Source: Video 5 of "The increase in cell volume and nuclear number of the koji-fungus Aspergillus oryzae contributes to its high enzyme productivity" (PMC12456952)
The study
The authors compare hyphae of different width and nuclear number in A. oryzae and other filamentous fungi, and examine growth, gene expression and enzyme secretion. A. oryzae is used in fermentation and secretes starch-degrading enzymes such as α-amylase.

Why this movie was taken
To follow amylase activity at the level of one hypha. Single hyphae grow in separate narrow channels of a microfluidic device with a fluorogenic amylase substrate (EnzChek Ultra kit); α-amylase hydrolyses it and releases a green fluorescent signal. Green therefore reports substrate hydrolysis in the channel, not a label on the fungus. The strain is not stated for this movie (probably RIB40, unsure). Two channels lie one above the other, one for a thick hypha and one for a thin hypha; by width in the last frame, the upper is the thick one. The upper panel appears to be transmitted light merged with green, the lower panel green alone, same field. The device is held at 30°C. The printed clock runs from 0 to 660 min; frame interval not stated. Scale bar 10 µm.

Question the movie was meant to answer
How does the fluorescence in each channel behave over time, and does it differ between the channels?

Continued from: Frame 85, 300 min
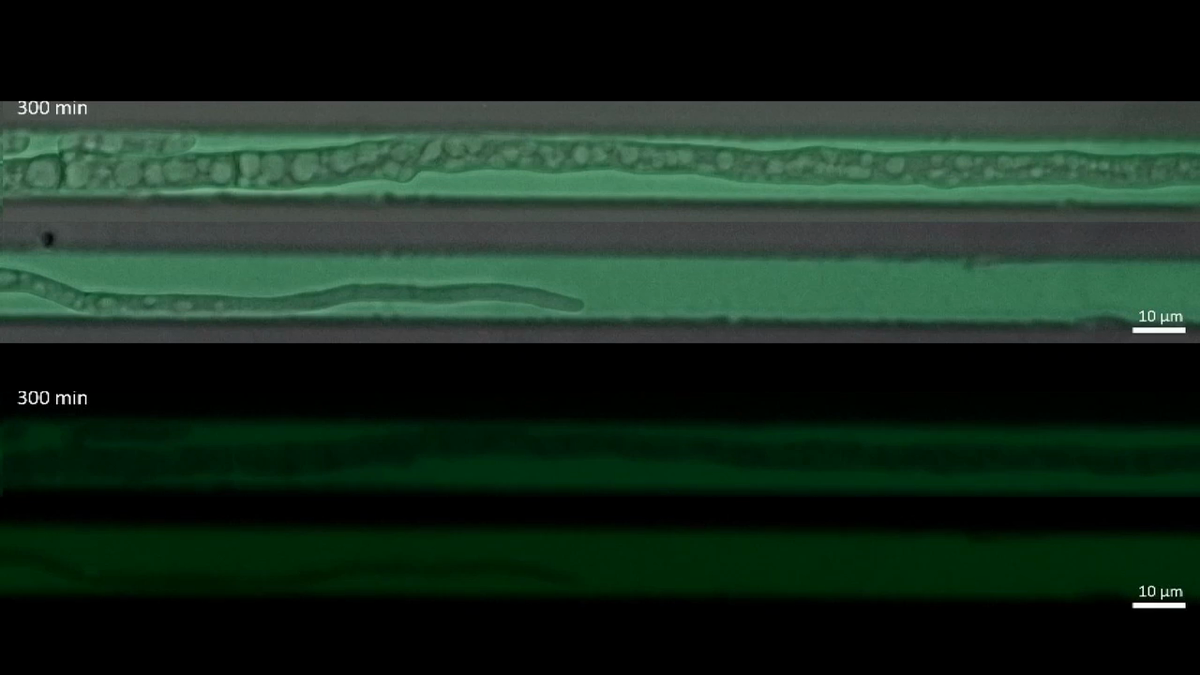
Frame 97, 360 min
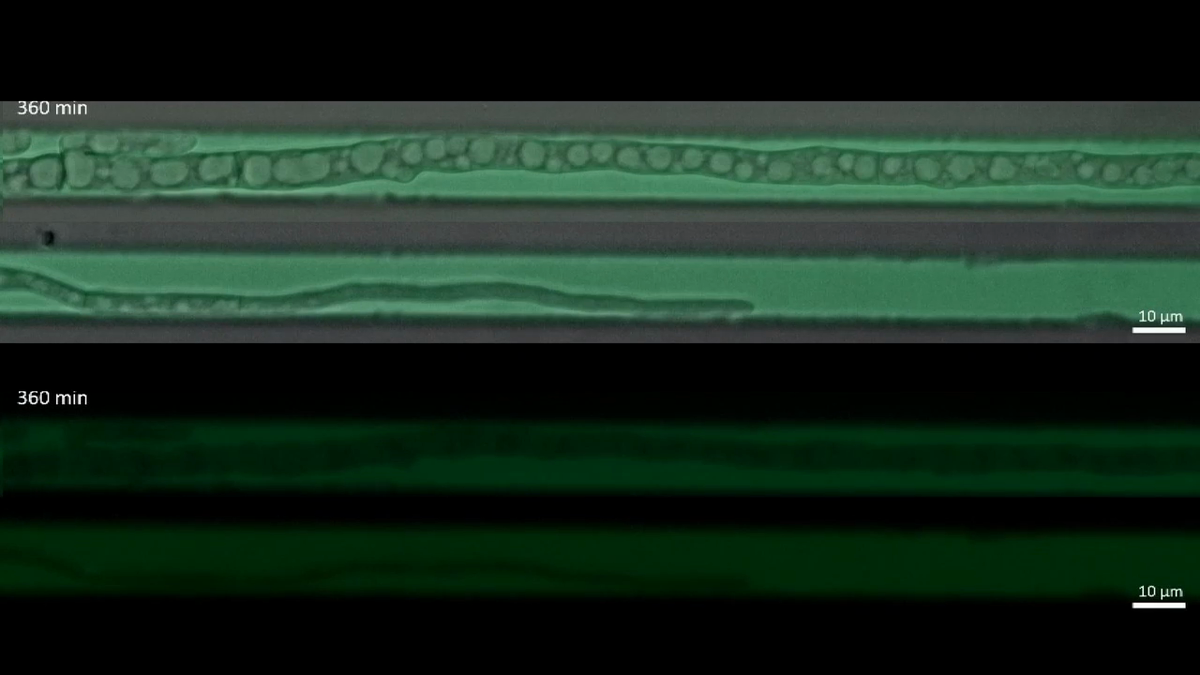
The thick hypha's older compartments are becoming more vacuolated. The crowded small vacuoles of 300 min have given way along most of the visible tube to fewer, rounder ones about 4–7 µm across, one already about 11 µm long, with cytoplasm squeezed between them. They probably fused and took up water, though focus may exaggerate the change. The tube itself has not widened, so this remodels existing volume and probably frees cytoplasm to move forward.

The thin hypha is still extending by tip growth: its tip gained about 32 µm in 60 min, or 0.5 µm/min. On nearing the channel wall the tip turned and grew along it, as expected of a deflected tip, without losing average speed. Smooth cytoplasm now fills roughly 85 µm behind it, consistent with a lengthening supply zone. Two lines about 30 µm apart now cross its older tube, probably septa, so the thin hypha is also being divided into compartments.

Substrate fluorescence beside the thick hypha has risen again, to about a fifth above its 180 min level, and is nearly even along most of the channel, as expected if freed dye spreads quickly. Beside the thin hypha it is up by about 3%. α-Amylase product is therefore building up mainly in the thick hypha's channel.

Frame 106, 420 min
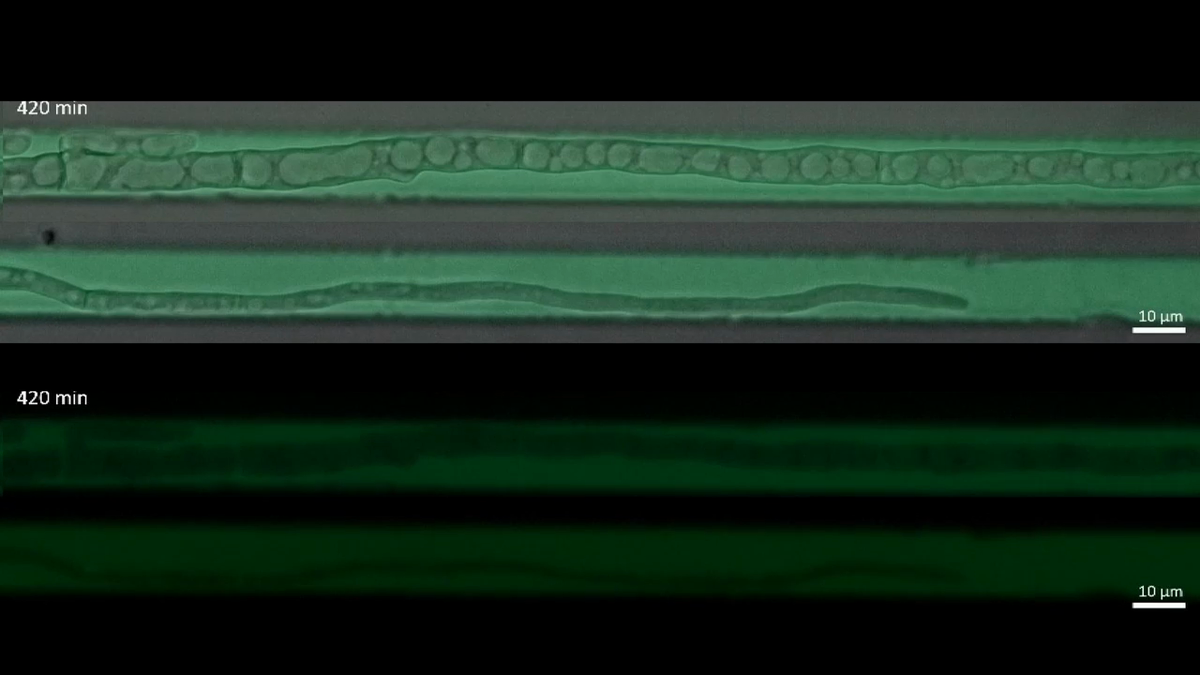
The thin hypha has accelerated again: its tip advanced about 40 µm in 60 min, or 0.7 µm/min, after 30 and 32 µm in the two previous hours. The tip left the channel wall and grew back into open medium, so wall contact did not fix its direction. Small vacuoles now appear farther forward in the older tube, yet roughly 100 µm of mostly smooth cytoplasm remains behind the tip, so vacuolation probably follows the advancing cytoplasm.

In the thick hypha, several vacuoles are now elongated, the longest roughly 18 µm, and nearly fill the tube, probably through continued fusion. Two further probable septa are now distinct, about 54 and 124 µm ahead of the second; the farther one was already faintly visible at 360 min. In the fluorescence view, faint brighter bands begin to mark the cross-walls against the dark tube.

Substrate fluorescence beside the thick hypha is now about a quarter above its 180 min level and rising steadily, whereas beside the thin hypha it is up by only about 4%. Faster growth of the thin hypha has thus not brought much product, while the thick channel accumulates it although the main tip is out of view.

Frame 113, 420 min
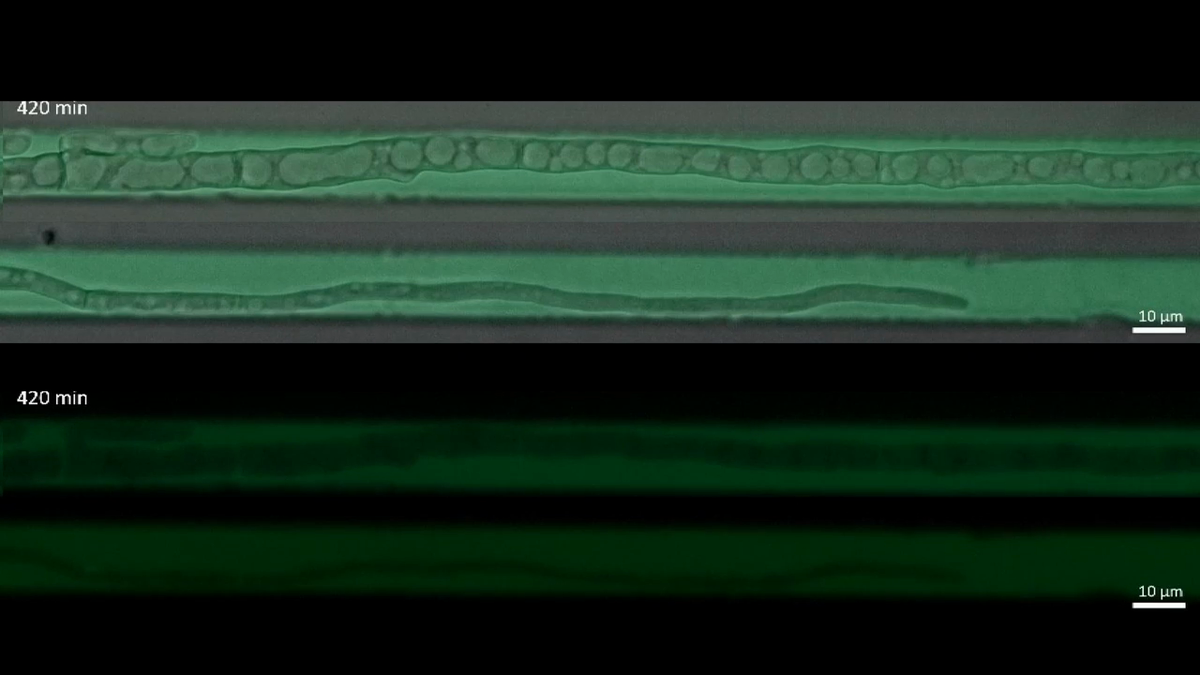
Neither hypha has visibly grown and substrate fluorescence is unchanged. The clock still reads 420 min, so this is the same time point held on screen, and it says nothing about a pause in growth or secretion.

The held view does bear on the state of the vacuolated thick hypha. Apart from faint bands at its cross-walls, its whole tube stays darker than the medium, and even the largest vacuoles show no clear fluorescence of their own. The tube has brightened since 180 min only about in proportion to the medium around it, as expected if out-of-focus signal from the medium shines over it. Its compartments are therefore probably alive with intact membranes, since a lysed one would tend to let small fluorescent fragments in. There is likewise no sign that the hypha is taking up labelled product and storing it in its vacuoles, although a weak amount could be hidden.

In the thin hypha's channel, the medium ahead of the tip is about as bright as that beside the older tube, so hydrolysis is not visibly concentrated at either place.

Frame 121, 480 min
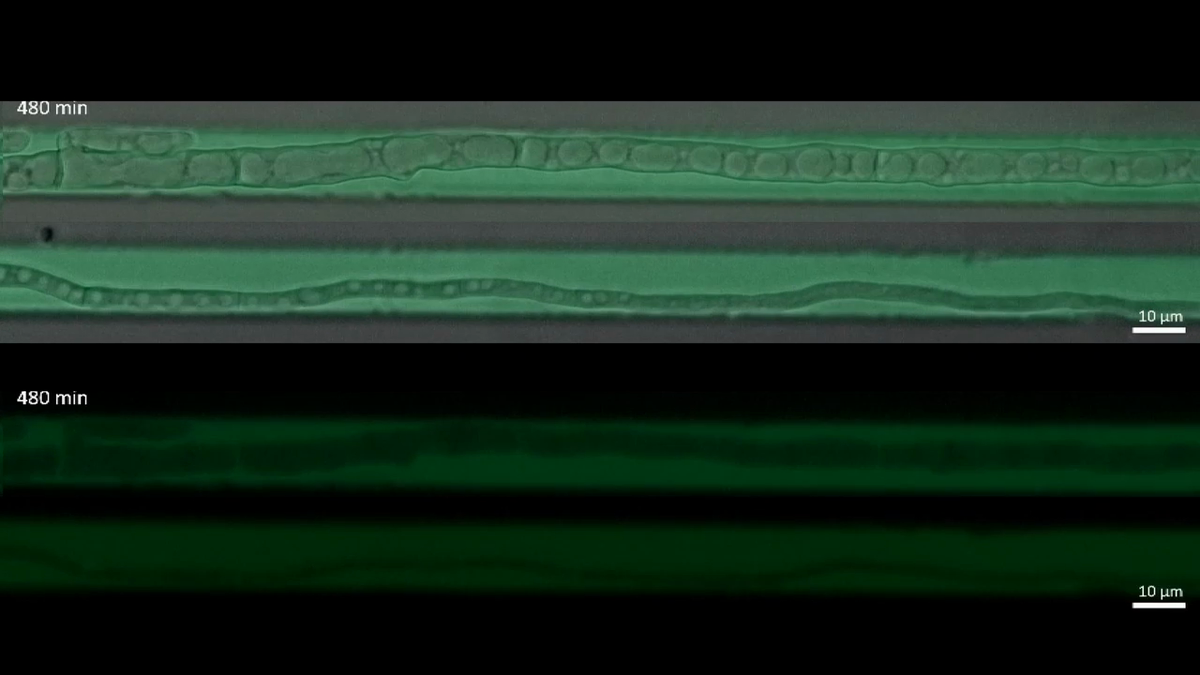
The thin hypha is now ageing the way the thick one did: its growing end has moved out of view while its older tube fills with vacuoles. The tip advanced at least 44 µm in 60 min, so it kept or exceeded its earlier 0.7 µm/min. Distinct round vacuoles, about 2 µm across, now reach roughly 40 µm farther forward, leaving at least 100 µm of mostly smooth cytoplasm ahead. This supports the idea that vacuolation follows the advancing cytoplasm, probably filling old volume while proteins and organelles move toward the tip. A third cross-line, about 42 µm ahead of the second, is probably another septum.

In the thick hypha, neighbouring small vacuoles have been replaced by larger, longer ones that press against the walls, consistent with further fusion. Its tube width has not visibly changed.

Substrate fluorescence beside the thick hypha has climbed to about a third above its 180 min level, against about 6% beside the thin one, and the cross-walls of the thick hypha show as brighter bands than an hour ago. Product therefore keeps accumulating where mature, vacuolated compartments lie. With both main tips out of view, some may diffuse in from enzyme released beyond the visible stretch.

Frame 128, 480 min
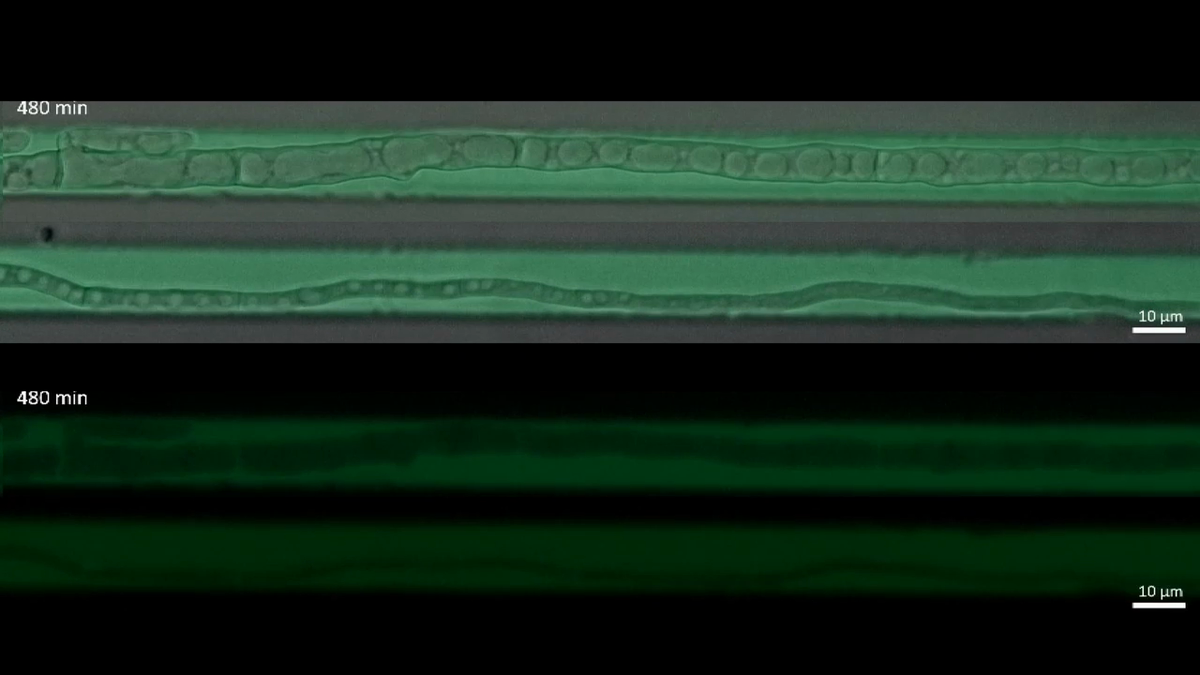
Neither hypha has visibly changed and substrate fluorescence is steady within each channel. The clock still reads 480 min, so this is one time point held on screen and says nothing about a pause in growth, vacuole fusion or secretion.

The held view does strengthen the case that the cross-lines in the thick hypha are real septa. At all four positions the fluorescence view shows a brighter band across the otherwise dark tube, strongest at the two older ones, about 34 µm apart. A cross-wall could produce this if small fluorescent fragments enter its porous wall material while the membranes on either side keep them out of the cytoplasm, or if the compartments draw apart slightly there and let in more medium signal. Hydrolysis at the wall is a third possibility, because in A. oryzae tagged α-amylase is delivered to septa as well as to tips (PMC8303533). The compartments between remain dark, so they are probably intact despite their heavy vacuolation and could still contribute enzyme to the rising signal in this channel.

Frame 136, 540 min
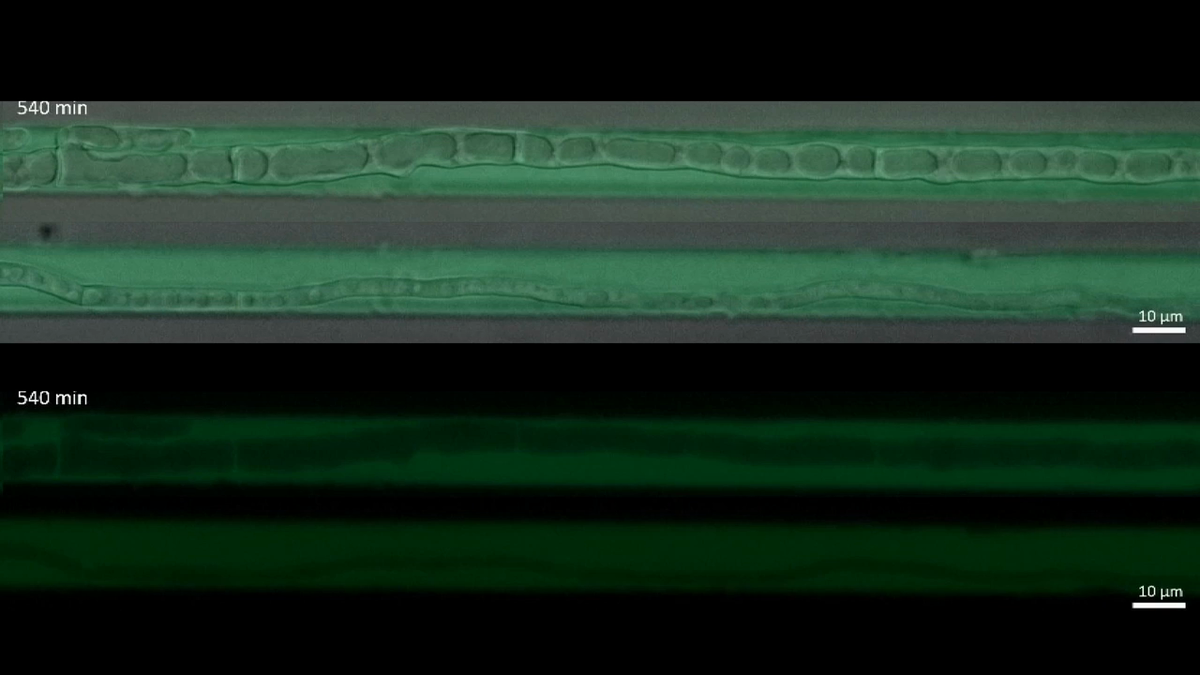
The thick hypha's vacuoles are still merging. Between the more distant cross-walls, pairs of rounded vacuoles have been replaced by single bodies up to about 10-14 µm long, and many of the small ones between them have gone. Fusion into fewer, larger vacuoles is the likeliest cause, since the tube has not visibly widened. Vacuoles end at the four probable septa, so each compartment seems to remodel its own contents.

In the fluorescence view the two older septa now stand out more strongly from the dark tube than an hour ago, although the surrounding medium has not brightened. More freed dye may lie in or at these cross-walls, or the changed focus may show them better.

The thin hypha looks granular farther forward, which may mean vacuoles or organelles spreading along its ageing tube, but its channel has shifted in focus, so this is uncertain.

Substrate fluorescence beside the thick hypha levels off this hour, about 2% lower, which the focus shift could explain; it stays nearly a quarter above its starting level, whereas the thin hypha's channel is only about 6% above its own. The difference in accumulated hydrolysis therefore persists.

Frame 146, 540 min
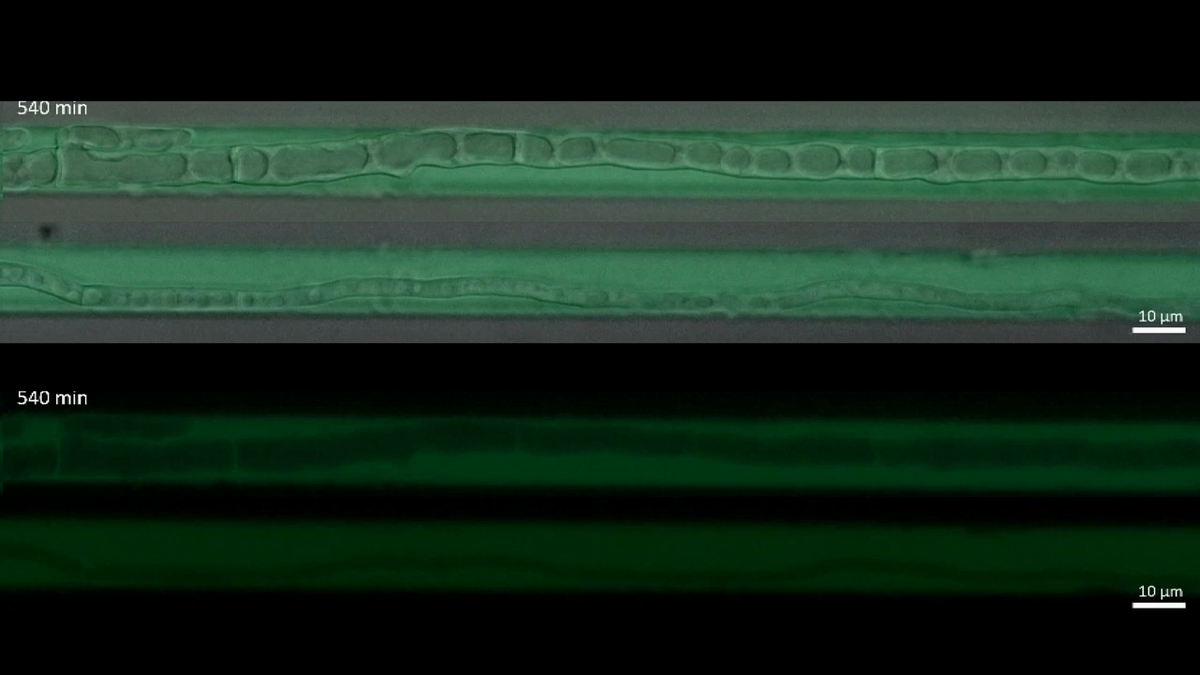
Neither hypha has visibly changed and substrate fluorescence is steady within each channel. The clock still reads 540 min, so this is one time point held on screen and says nothing about a pause in growth, vacuole fusion or secretion.

The held view does show an age gradient along the thick hypha. Between the probable septa nearest the entrance, which are about 33 µm apart, the compartment is filled mainly by one vacuole about 20 µm long. The next compartment, about 53 µm long, holds a few large vacuoles, and the one after it, about 68 µm, a row of smaller, rounder ones. Fusion has therefore probably gone furthest in the oldest part, which fits my earlier reading. The shorter older compartments may also have been divided more often, though their spacing could have been set when each wall formed.

The septa follow the same gradient: the two older ones are about twice as bright against the tube as the two younger ones. Dye may collect in a cross-wall as it ages, or older septa may be thicker or secrete more enzyme. No halo surrounds the compartments themselves, so vacuole stage shows no separate local link to α-amylase activity.

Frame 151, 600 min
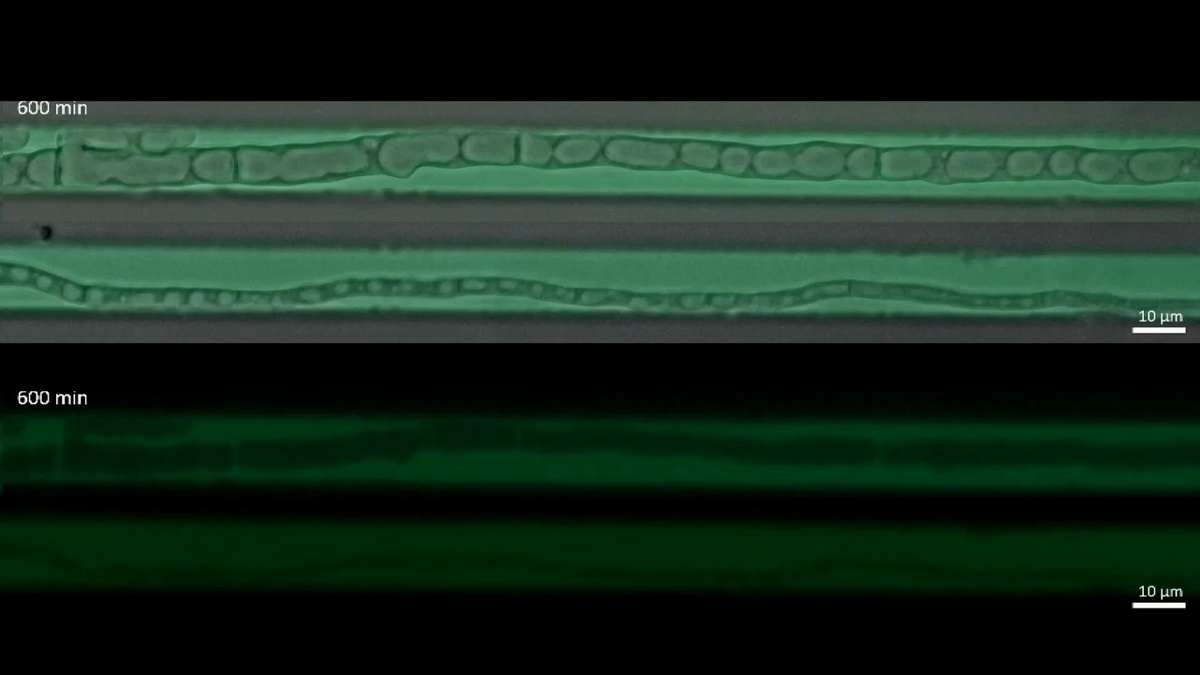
The thick hypha's vacuoles are still merging, now at fewer places. Beside the second septum, a rounded vacuole and its long neighbour, separate at 540 min, have joined into one body about 24 µm long with a waist where they met, which is direct evidence for fusion. Most other large vacuoles keep their positions, with cytoplasm left as thin layers along the walls and between them.

The thin hypha is now clearly following the same path. The granular texture I was unsure about at 540 min resolves, in better focus, into discrete vacuoles about 2–4 µm long, with substantial cytoplasm between them. They reach about 160 µm into the visible channel, with mostly smoother cytoplasm beyond. Two more cross-lines are visible, about 22 and 75 µm ahead of the third, so it has five probable septa, though sharper focus may have revealed older ones. Its tube is therefore dividing into ageing compartments behind an out-of-view tip.

Substrate fluorescence beside the thick hypha has risen again, to about a third above its starting level, against about 6% beside the thin one. Product thus continues to build up in the thick hypha's channel.

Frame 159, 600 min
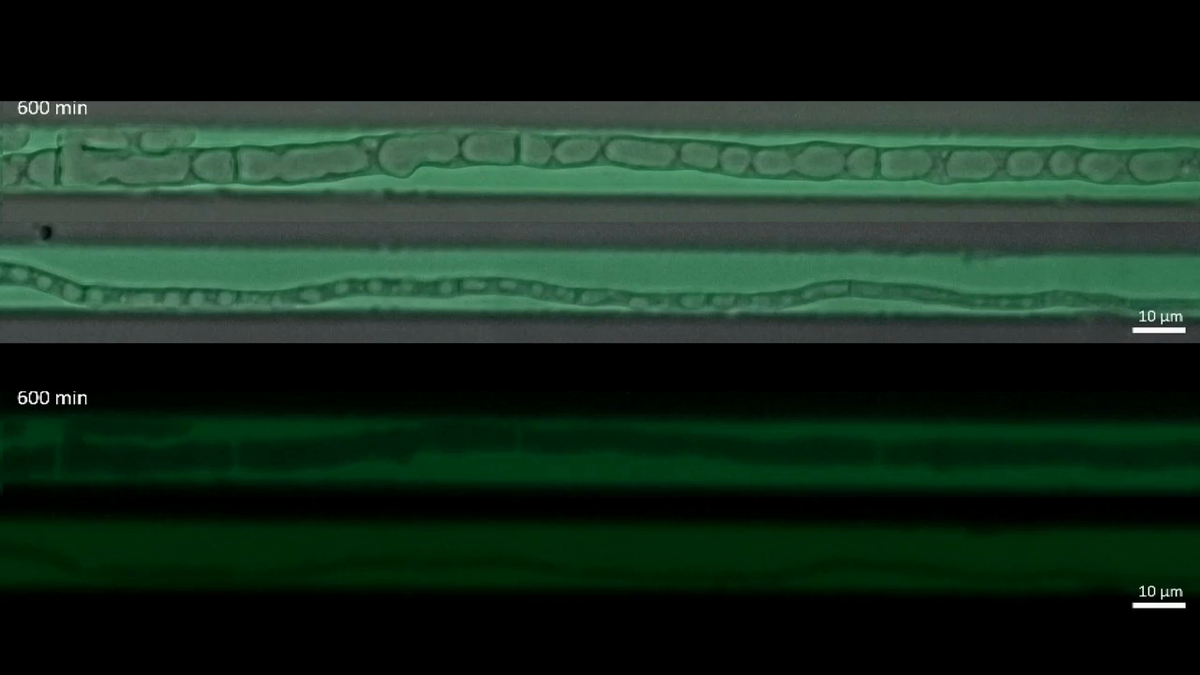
Neither hypha has visibly changed and substrate fluorescence is steady. The clock still reads 600 min, so this is one time point held on screen and says nothing about a pause in vacuole fusion, growth or secretion.

The held view refines how far the thin hypha has aged. A few rounded bodies about 2 µm across, probably small vacuoles, sit in its tube roughly 185–200 µm into the visible channel, beyond the larger ones. Vacuolation therefore seems to start as scattered small vacuoles well ahead of the crowded zone, so the cytoplasm I called mostly smoother there is already beginning to change.

The medium beside the thick hypha is plainly brighter than that beside the thin one in the fluorescence view, whereas the two were similar at the start. Because each is compared with its own starting level, the different rendering of the channels cannot easily create this divergence. Greater accumulated hydrolysis beside the thick hypha is the likeliest reading, though by itself it does not show how much α-amylase each hypha releases.

